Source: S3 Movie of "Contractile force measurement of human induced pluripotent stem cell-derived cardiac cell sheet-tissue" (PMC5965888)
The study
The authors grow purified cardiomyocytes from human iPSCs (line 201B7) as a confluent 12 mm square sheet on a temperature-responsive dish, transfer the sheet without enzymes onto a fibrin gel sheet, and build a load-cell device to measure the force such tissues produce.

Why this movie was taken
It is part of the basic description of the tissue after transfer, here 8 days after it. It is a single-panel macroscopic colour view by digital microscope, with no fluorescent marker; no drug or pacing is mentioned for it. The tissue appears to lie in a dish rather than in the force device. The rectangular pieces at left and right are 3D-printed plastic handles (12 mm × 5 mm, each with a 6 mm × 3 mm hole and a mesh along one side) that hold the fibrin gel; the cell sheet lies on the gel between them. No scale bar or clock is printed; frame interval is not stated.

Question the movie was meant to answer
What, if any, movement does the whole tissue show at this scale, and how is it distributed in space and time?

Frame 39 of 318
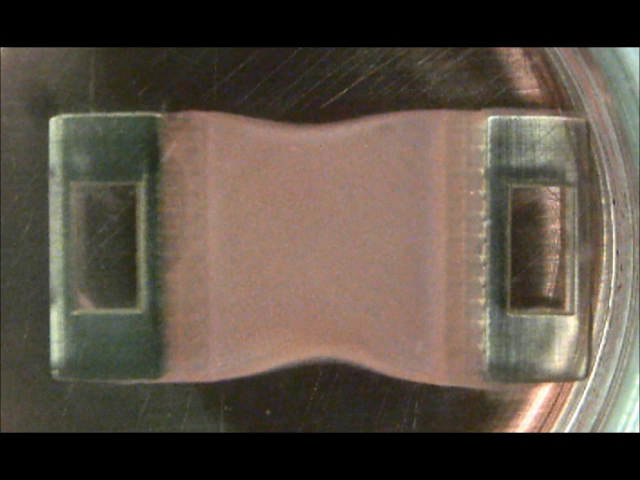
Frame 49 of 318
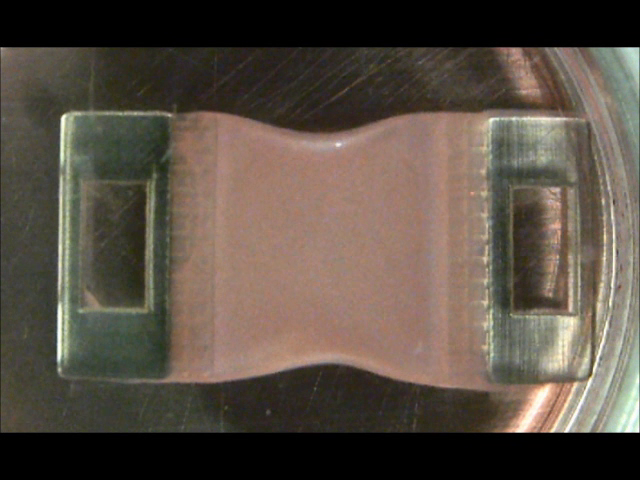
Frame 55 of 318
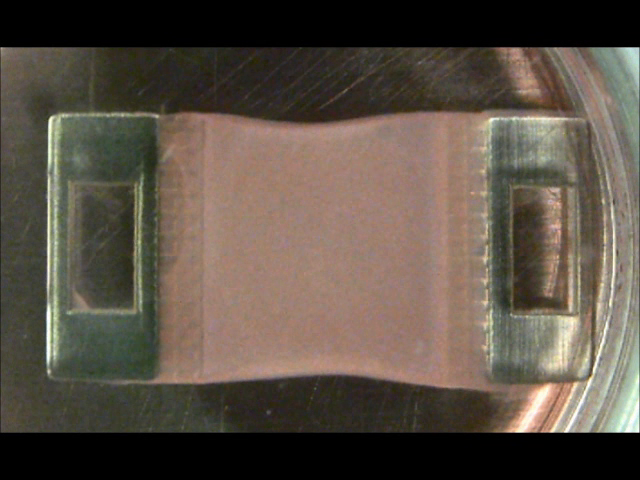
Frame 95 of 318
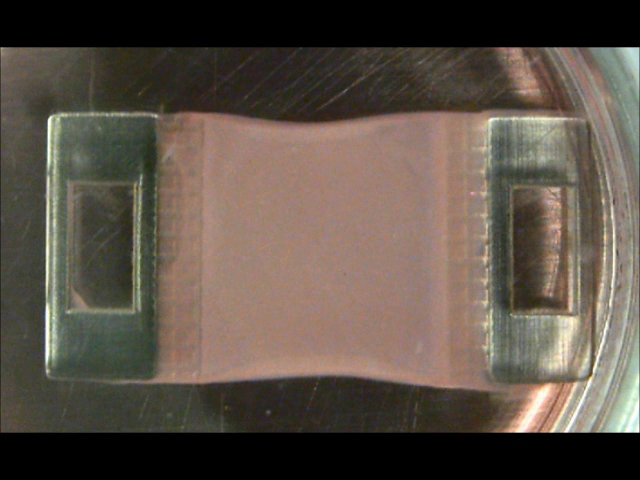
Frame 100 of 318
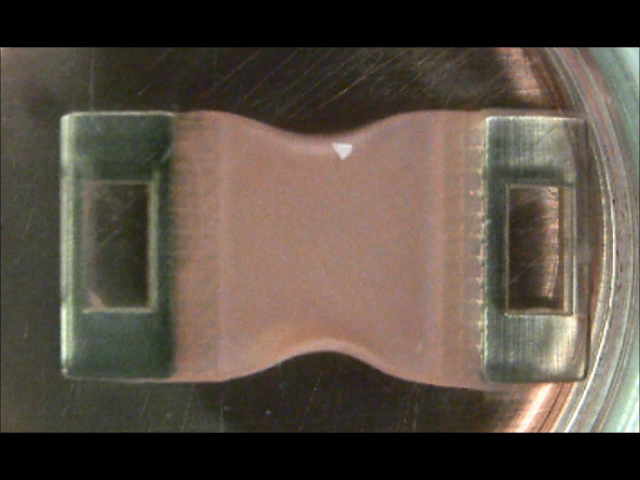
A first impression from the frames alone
The lower side leads both contraction and relaxation in every beat, so each beat runs a closed loop rather than retracing its path. Seen: at frames 39, 158, 218 and 278 the lower margin is already drawn in while the upper has barely moved. At frames 166 and 286 the order is swapped, with the lower margin recovering and the upper still drawn in. The left handle's lower end leads and its upper end lags. Inference: a lead at both turning points fits earlier activation on the lower side better than a merely softer lower margin, which should mainly change amplitude. Handle friction or a viscoelastic difference between the margins remains possible. Repeated frames and an unknown frame interval prevent conversion to conduction velocity.

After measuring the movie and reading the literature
One edge of heart-cell sheet beats first
In 5 of 5 recorded beats of one lab-grown human heart-cell sheet, the lower edge pulled in about one and a half camera frames before the upper edge and began to let go about two frames earlier; a signal crossing the sheet from bottom to top would explain this, but that cause was not tested.

The tests that would settle the cause are missing: no voltage or calcium was recorded in this tissue, it was not paced from each margin, and it was not rotated. One tissue and five beats are available.

A sheet of human heart cells on fibrin pulls its two free margins inward at each beat and drags the left handle along. The first reader said the lower side leads both contraction and relaxation, so each beat runs a loop. With repeated frames removed, the lower margin leads in 5 of 5 beats, at five positions, throughout the rise and in early relaxation, always by more than 0.64 frame. At mid-span the lag is about 1.4 unique frames on the rise and about 2 at peak and in early relaxation; loop area is 0.44-0.46 of the unit square. Later the lag collapses: at half-relaxation it is 0.3 frame at mid-span, and at x=360 the lower margin leads in only 3 of 5 beats, then 1 of 5. The claim is narrowed to contraction and early relaxation.

The best account, not proven, is earlier activation of the lower side. In 5 of 5 beats the lower margin moves out while the upper still moves in, like the rebound of early-activated heart wall. A delay fits the upper trace with 1.0-1.1 px error, an amplitude difference alone with more than 3.2 px. Both handles turn lower end first. If playback is near 30 frames per second, which is not stated, the speed would be about 0.2 m/s, as published.

Several results count against a simple wave. One delay does not describe late relaxation. A plain viscous lag fits nearly as well, 1.4-1.5 px. The interior colour map shows no clean wave. The upper margin is not consistently stretched first. The handles turn as rigid bodies, and the left handle's small lag could be largely camera readout. Its slow creep shows that friction or creep acts, and the upper margin glints as it tilts. Readout is too small to explain the margin lag.

The paper does not report this. It uses S3 to show visible beating and calls calcium in another tissue highly synchronised; no figure plots S3. In S4 calcium rises within about two frames and falls earlier in the lower band, which is compatible but not a test.

In the nearest study a paced wave crossed engineered heart tissue in about 50 ms, but no mechanical dyssynchrony was detected at the posts. What is left as new is a visible crosswise lag in one sheet: a new case of a known kind.

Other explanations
1. Friction, adhesion or a viscoelastic difference between the sides (about 18%). For: the left handle creeps over the movie; a first-order lag of 1.35-1.4 frames fits fairly well. Against: both handles turn lower end first; the delay model fits better in 5/5 beats; a passive lag should persist in relaxation, where the lag nearly vanishes. Not excluded.
2. Upper margin curls or rises out of plane first (about 13%). For: glint on the upper margin from frame 40; the paper notes vertical shaking in a horizontally mounted rat tissue. Against: does not by itself turn both handles. Not excluded.
3. Regional difference in twitch speed or length with simultaneous activation (about 7%). For: in S4 the lower band's calcium signal ends earlier in both beats. Against: an onset delay at 10% of the rise.
4. Row-by-row camera readout (about 2% as full cause). Bound: margins about 240 of about 385 image rows apart, so at most about 0.64 frame if readout fills the frame interval; the margin lag exceeds this in 5/5 beats at five positions on the rise and is not constant in the fall. It could account for much of the LEFT-handle lag, which is mostly below 0.64. Sensor type not verified.
5. Softer lower margin alone: rejected as the sole cause (amplitude-only fit rms above 3.2 px).
6. Repeated frames: removed, so excluded.

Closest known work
Nearest: PMC8828044 (opened), human iPSC heart tissue in fibrin paced from one end; calcium crosses 8 mm in about 50 ms (about 0.16 m/s). Same: size of delay. Differs: posts moved synchronously and the authors could not detect mechanical dyssynchrony; here a mechanical lag is seen, across the width, with no pacing described. What is left as new is only that visible lag in one freely moving sheet.
PMC7511828 (opened): hiPSC sheets on a dish; excitation crosses one way, contraction and relaxation order vary by region and pacing site, 0.19-0.23 m/s. Same idea; differs in being an attached monolayer.
PMC10716988 (opened): early shortening then rebound stretch of the earlier-activated wall in patients and a model. Same signature; different system.
PMC9830584 (opened): wide-field mapping of voltage, calcium and mechanical waves in hiPSC-CM layers; method precedent.
PMC12371756 (opened): Tokyo Women's Medical University tissues, force and synchrony; no two-margin lag in the passages read.

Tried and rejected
Right-side delay gradient as an independent wave map: rejected, linear in y, rigid turn. Right handle's outer wall tracking: one band of eight failed. Dish control: bands moved 0.05-0.14 px except 0.44, 0.29 px at the top and bottom bands. Interior brightness/colour timing: noisy, mixed, confounded by glint and tilt. Outward pre-stretch of upper margin: inconsistent, not claimed. S4 onset order by row: overlay is thresholded; lower-right pixels appear first in both beats but row half-rise differs by less than a frame. S1/S2: uninformative. Amplitude-only model: rejected; first-order lag: not rejected. Lead throughout relaxation: rejected at x=340-360.

